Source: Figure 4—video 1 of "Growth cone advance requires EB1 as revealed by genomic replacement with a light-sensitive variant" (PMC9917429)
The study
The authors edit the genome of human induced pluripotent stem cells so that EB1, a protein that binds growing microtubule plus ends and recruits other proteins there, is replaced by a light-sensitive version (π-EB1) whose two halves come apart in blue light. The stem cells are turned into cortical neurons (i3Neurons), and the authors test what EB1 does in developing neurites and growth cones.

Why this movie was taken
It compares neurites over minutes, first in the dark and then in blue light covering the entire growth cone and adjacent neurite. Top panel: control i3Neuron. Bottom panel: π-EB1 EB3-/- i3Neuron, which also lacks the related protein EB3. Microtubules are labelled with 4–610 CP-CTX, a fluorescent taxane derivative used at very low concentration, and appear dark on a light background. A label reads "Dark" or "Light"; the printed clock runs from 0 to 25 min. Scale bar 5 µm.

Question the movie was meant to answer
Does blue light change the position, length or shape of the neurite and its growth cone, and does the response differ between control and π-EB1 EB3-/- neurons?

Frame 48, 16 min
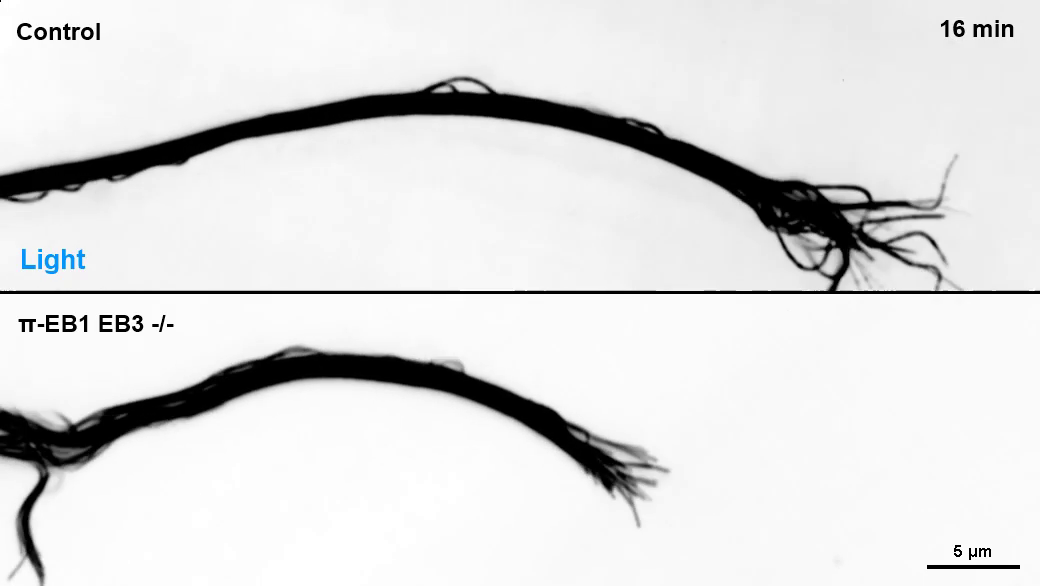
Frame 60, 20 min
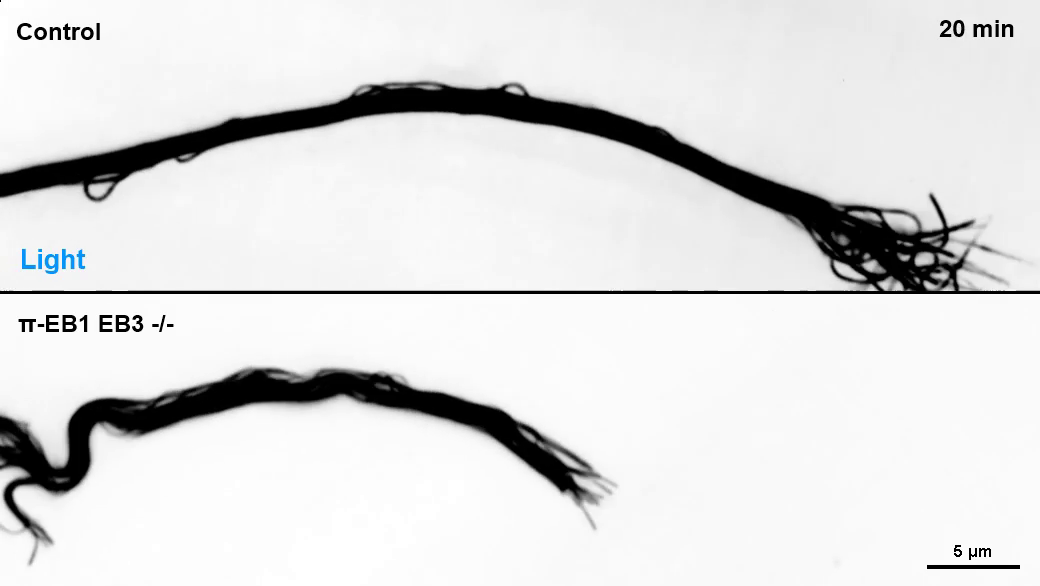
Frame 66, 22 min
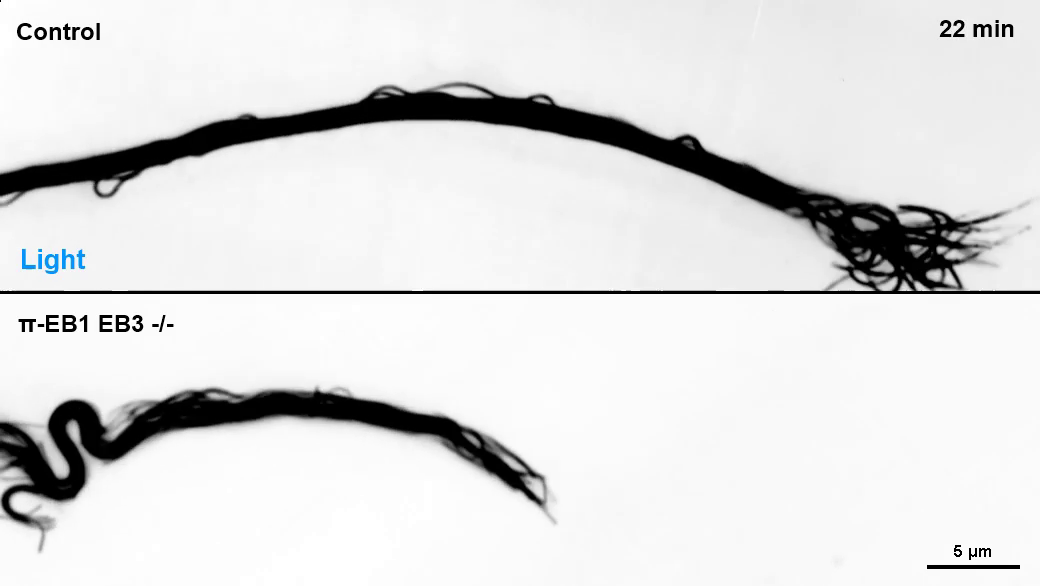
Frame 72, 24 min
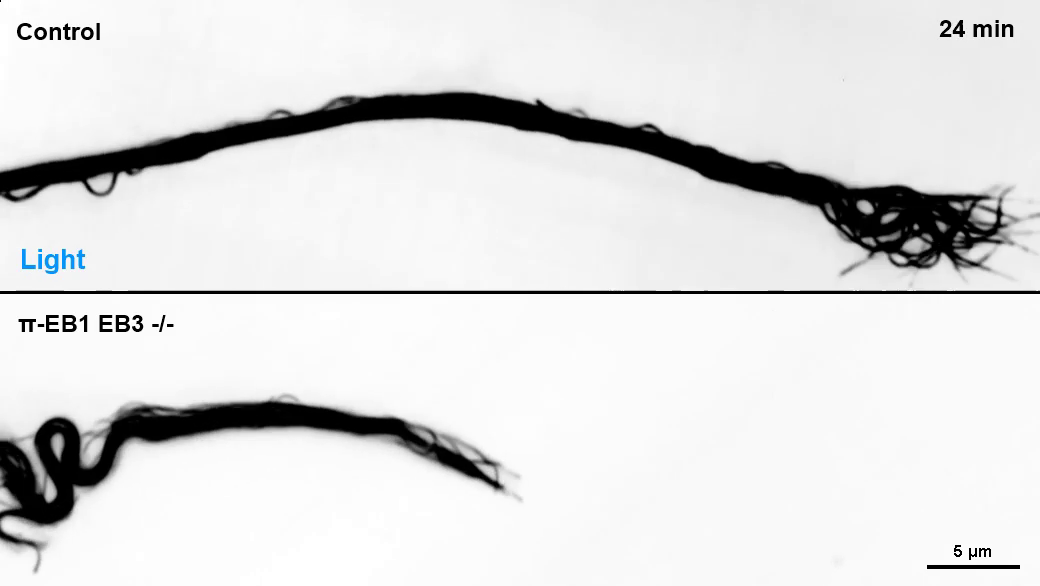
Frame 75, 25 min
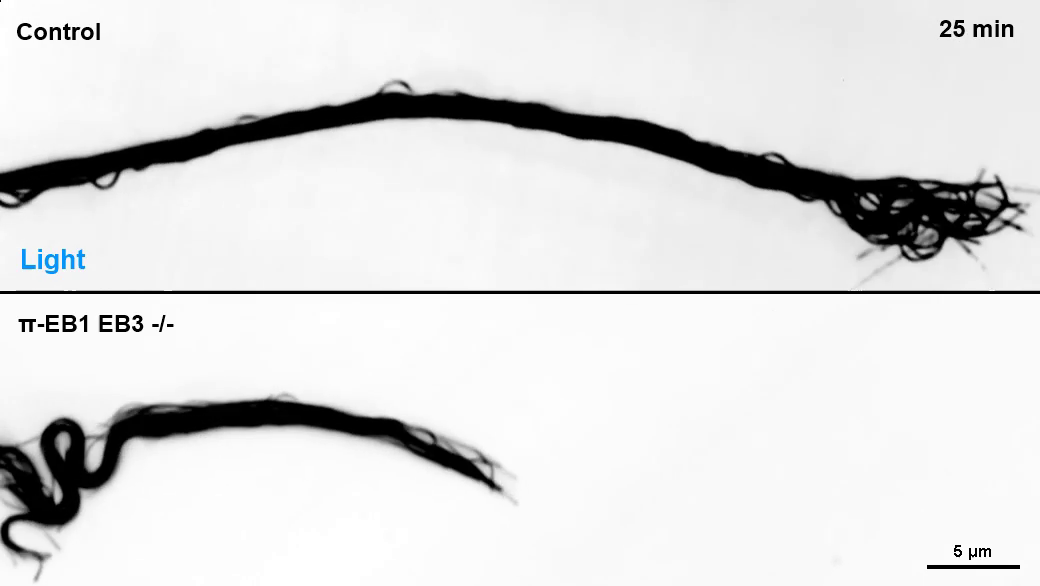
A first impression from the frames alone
The control shaft bundle and looped array nearly part at the neck, then rejoin within about a minute. Seen: at 21-22 min strands at the neck are loosened. At 23 min the dense shaft ends bluntly and only a few pale, blurred strands bridge to the looped array. By 24 min a dense bundle fills the gap. The notes describe strands being gathered, but not this near-discontinuity. Inference: the looped array may move forward semi-independently, pulling the overlap thin, and the shaft bundle then slides or is zippered across. Polymerisation alone would need many microtubules to fill the gap in about a minute, so sliding seems likelier. This would make extension a cycle of separating and re-bundling, not smooth consolidation. A brief focus shift at the neck could mimic it, because the strands there look blurred.

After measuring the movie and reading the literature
Apparent microtubule gap is loosened, blurred strands
In one image of one neuron the microtubule bundle behind the growing tip looks nearly broken, but a dark strand and a full-width band of blurred signal still join the two sides, so it is better read as brief loosening than as parting.

An advancing growth cone has to gather loose, looped microtubules into the tight bundle of the neurite shaft. The reader proposed that in this control neuron the two parts nearly separate at 23 min and rejoin by sliding, so that growth is a cycle of parting and re-bundling.

Three tests that this needs could not be run: z-stacks, unclipped intensity across the neck, and marked microtubules. The event is also one image, 1 of 26 time points in one neuron.

What is seen is real but narrower than claimed. The near-black core of the neck falls to 12 px, 0.44 of the shaft width, having never been below 0.86 before 21 min, and returns to 27 px at 24 min. Yet a continuous dark strand about 0.65 um thick still joins the parts, and grey signal fills the rest. At a looser cut-off the neck is 30 px wide, equal to the shaft and within the range of all other times; when I erased the same strands artificially the measure fell to 13-15 px. So there is no empty gap. The grey builds up over 20-23 min, and the soft edges are local to the neck while the shaft stays sharp. I infer loosened strands, some out of focus, exaggerated by a clipped display (about 68%).

One measurement goes against this. The grey amounts to only about 2-4 single strands. A confocal discards out-of-focus light, so this does not settle the matter, and I give a true drop in microtubule number about 22%.

Sliding is not supported, but not excluded. As the neck fills, the nearest shaft landmark moves 18 px and five of six array patches 17-19 px, together about 1 um. However, a shaft landmark further back moves only 10 px, the array moves 5-11 px while the near landmark stays still in the next minute, and the minute in which the thinning forms could not be tracked reliably.

It did not repeat in the one other control cone with visible microtubules: its neck narrows once as the array collapses and does not refill, although blurred strands beside the neck appear there too.

The paper does not mention or plot the neck, and Fig 4A skips these minutes. The nearest printed idea is a review's model of stretch thinning behind the growth cone; bulk forward movement is known in chick, Aplysia and Drosophila neurons. What remains new is one unreplicated loosening. The raw 22-24 min images could show whether the neck lost signal.

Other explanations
(1) Real temporary drop in microtubule number at the neck, without independent array movement: about 0.22. For: grey equals few strands. Against: signal spans the full width. Clipping prevents the test.
(2) Array moves ahead, then shaft bundle slides or zips in (the reader's view): about 0.07. Against: while the neck fills (23 to 24 min) the nearest shaft landmark (hole at x=752) moves +18 px (r=0.96), and five of six array patches +17 to +19, the sixth +24 (r=0.53-0.81): no clear slip. For, or not excluded: a second shaft landmark further back (x=700) moves only +10 px in that minute, and from 24 to 25 min the hole moves -1 px while four array patches move +5 to +11, so the array can move relative to the shaft, though then with no neck thinning. From 22 to 23 min, when the thinning forms, matches are ambiguous (array -8 to +14; shaft +9 or +40) (all). The key test for slip therefore could not be made.
(3) Refilling by polymerisation: about 0.02. The reader's speed argument is weak: control plus-end growth is about 3.5-4 um/min (Fig 2D) against a gap of about 2.7 um.
(4) Whole-frame focus jump or encoding fault: about 0.01; shaft and loops stay sharp.

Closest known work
Nearest: PMC6275320 (opened, passages), a review proposing that stretching thins the axon behind a transition point, with a contractile node in the growth cone neck. Same: mechanical thinning near the neck. Differs: a model, with no minute-scale thin-and-refill event in the passages read. PMC5544698 (opened, passages): chick and Aplysia microtubules move forward in bulk at about the neurite's rate. Same: forward movement of shaft and central microtubules. Differs: speckle tracking, other species. PMC3823856 (opened, passages): Drosophila, docked mitochondria, forward movement of the meshwork. PMC3514283 (abstract only): MAP1b-dependent bundling and elongation. Five searches gave no report of a shaft bundle parting from the array and rejoining. Left as new: nothing established; only one unreplicated neck loosening.

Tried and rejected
Summed darkness across the neck (28-30 against 27-31 along the shaft) looked normal but is weak because of clipping; in a perpendicular sense it is also not corrected for bundle angle. Unrotated patch tracking gave edge-of-search matches and was not used. Single-strand values at two free tips (1346, 2649) took in more than one strand and were dropped. Fig2-video2: dark neck width falls from about 40 to 25 px as the array compacts, without refilling. The pi-EB1 neurite was not used as a test: it is retracting. Repeated frames and whole-frame focus were checked.

